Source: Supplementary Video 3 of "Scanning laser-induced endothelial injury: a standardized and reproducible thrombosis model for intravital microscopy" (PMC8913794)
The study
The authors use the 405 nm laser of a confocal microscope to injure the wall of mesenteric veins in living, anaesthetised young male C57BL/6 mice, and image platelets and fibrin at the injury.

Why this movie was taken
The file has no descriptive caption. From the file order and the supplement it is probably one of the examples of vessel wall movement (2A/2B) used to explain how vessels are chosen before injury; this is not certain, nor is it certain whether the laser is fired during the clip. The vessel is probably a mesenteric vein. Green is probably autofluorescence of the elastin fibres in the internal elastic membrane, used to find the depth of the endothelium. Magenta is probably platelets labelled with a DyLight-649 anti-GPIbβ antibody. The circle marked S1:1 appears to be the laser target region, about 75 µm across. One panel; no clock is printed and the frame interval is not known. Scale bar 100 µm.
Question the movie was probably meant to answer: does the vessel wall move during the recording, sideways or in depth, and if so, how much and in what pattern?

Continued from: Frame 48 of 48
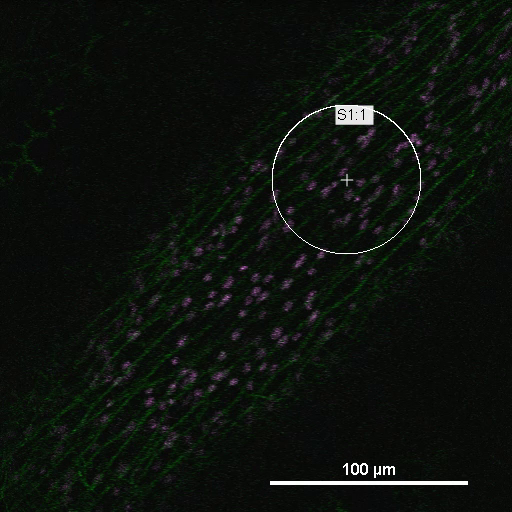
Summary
A mesenteric vein (probably) carries blood past a quiescent endothelium, and elastin fibres just outside that lining let its thin wall stretch and recoil. The vein hangs in a flexible mesentery, so body movements can shift it bodily. At rest the section grazed the elastic layer. At frames 2, 9, 17, 24, 32, 39 and 47 the wall at the target left that plane, exposing platelet-filled lumen between elastin-lined flanks. Some of these movements began in the lower vein one frame earlier (frames 1, 16 and 31) or lingered in the upper vein one frame later (25 and 40). Fat-like outlines outside the vein came into focus with each excursion, so mesentery and vein moved together. Each excursion lasted about one frame, and a small remainder took one to two more to settle (such as frames 10–12 and 40–41). Brief displacements separated by long rests suggest breathing and passive recoil. Flow kept replacing platelets, even when the wall was still. Loose groups came and went, elastin in the target always recovered, and no thrombus grew.

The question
Yes, the wall moves, chiefly in depth. It makes seven brief excursions about 7.5 frames apart, during which elastin in the target falls to 35–50% of its resting strength, and it returns to the same plane each time without measurable drift. Frame 24 shows the displaced state; frames 10, 33 and 48 show early recovery. Sideways movement is small: about 0.5–1 µm for the fat-like outline and at most about 2 µm for the flanks. In another clip of this study (Supplementary Video 4) elastin never fell by more than about 15%, so this vein is clearly the less stable one.

The movie answers the pattern clearly but the amount only partly. One optical plane gives no depth distance or certain direction, and without a frame interval there is no rate. A faster cycle hidden between frames is unlikely, because a movement seen at the end of one frame continues at the start of the next. Breathing remains an inference. In other anaesthetised mice it moved the liver every 1–2 s (PMC3313950) and gave single-frame spikes in colon imaging (PMC6906443). Regularity alone cannot exclude the gut, since mouse intestine can contract steadily at about 37 per minute (PMC7817771).

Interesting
First, the wall recovers quickly and then settles slowly. This could reflect mesenteric viscoelasticity, or simply the decay of a breath's pressure. I am moderately sure of the pattern, less so of the cause. Fast depth imaging with a respiration trace, compared with a brief breath hold, would separate these.

Second, loose platelet groups near the wall repeatedly dispersed within a frame, and platelets had close neighbours in the next frame no more often than in distant frames. Most are therefore passing neighbours, perhaps crowded there by red cells; contacts shorter than a frame cannot be excluded. Faster imaging could track individual cells, and blocking P-selectin or GPIbα would test for contacts.

Third, excursions did not remove elastin evenly along the vein. Scan timing explains most of this: treating the rows as recorded from the upper end down turns all seven excursions into one repeated pulse, better than assuming a simultaneous change or the reverse order. A slight standing dip just beyond the target remains during the rests. Reversing the scan direction would test the timing, and breath-triggered stacks would measure any true tilt.

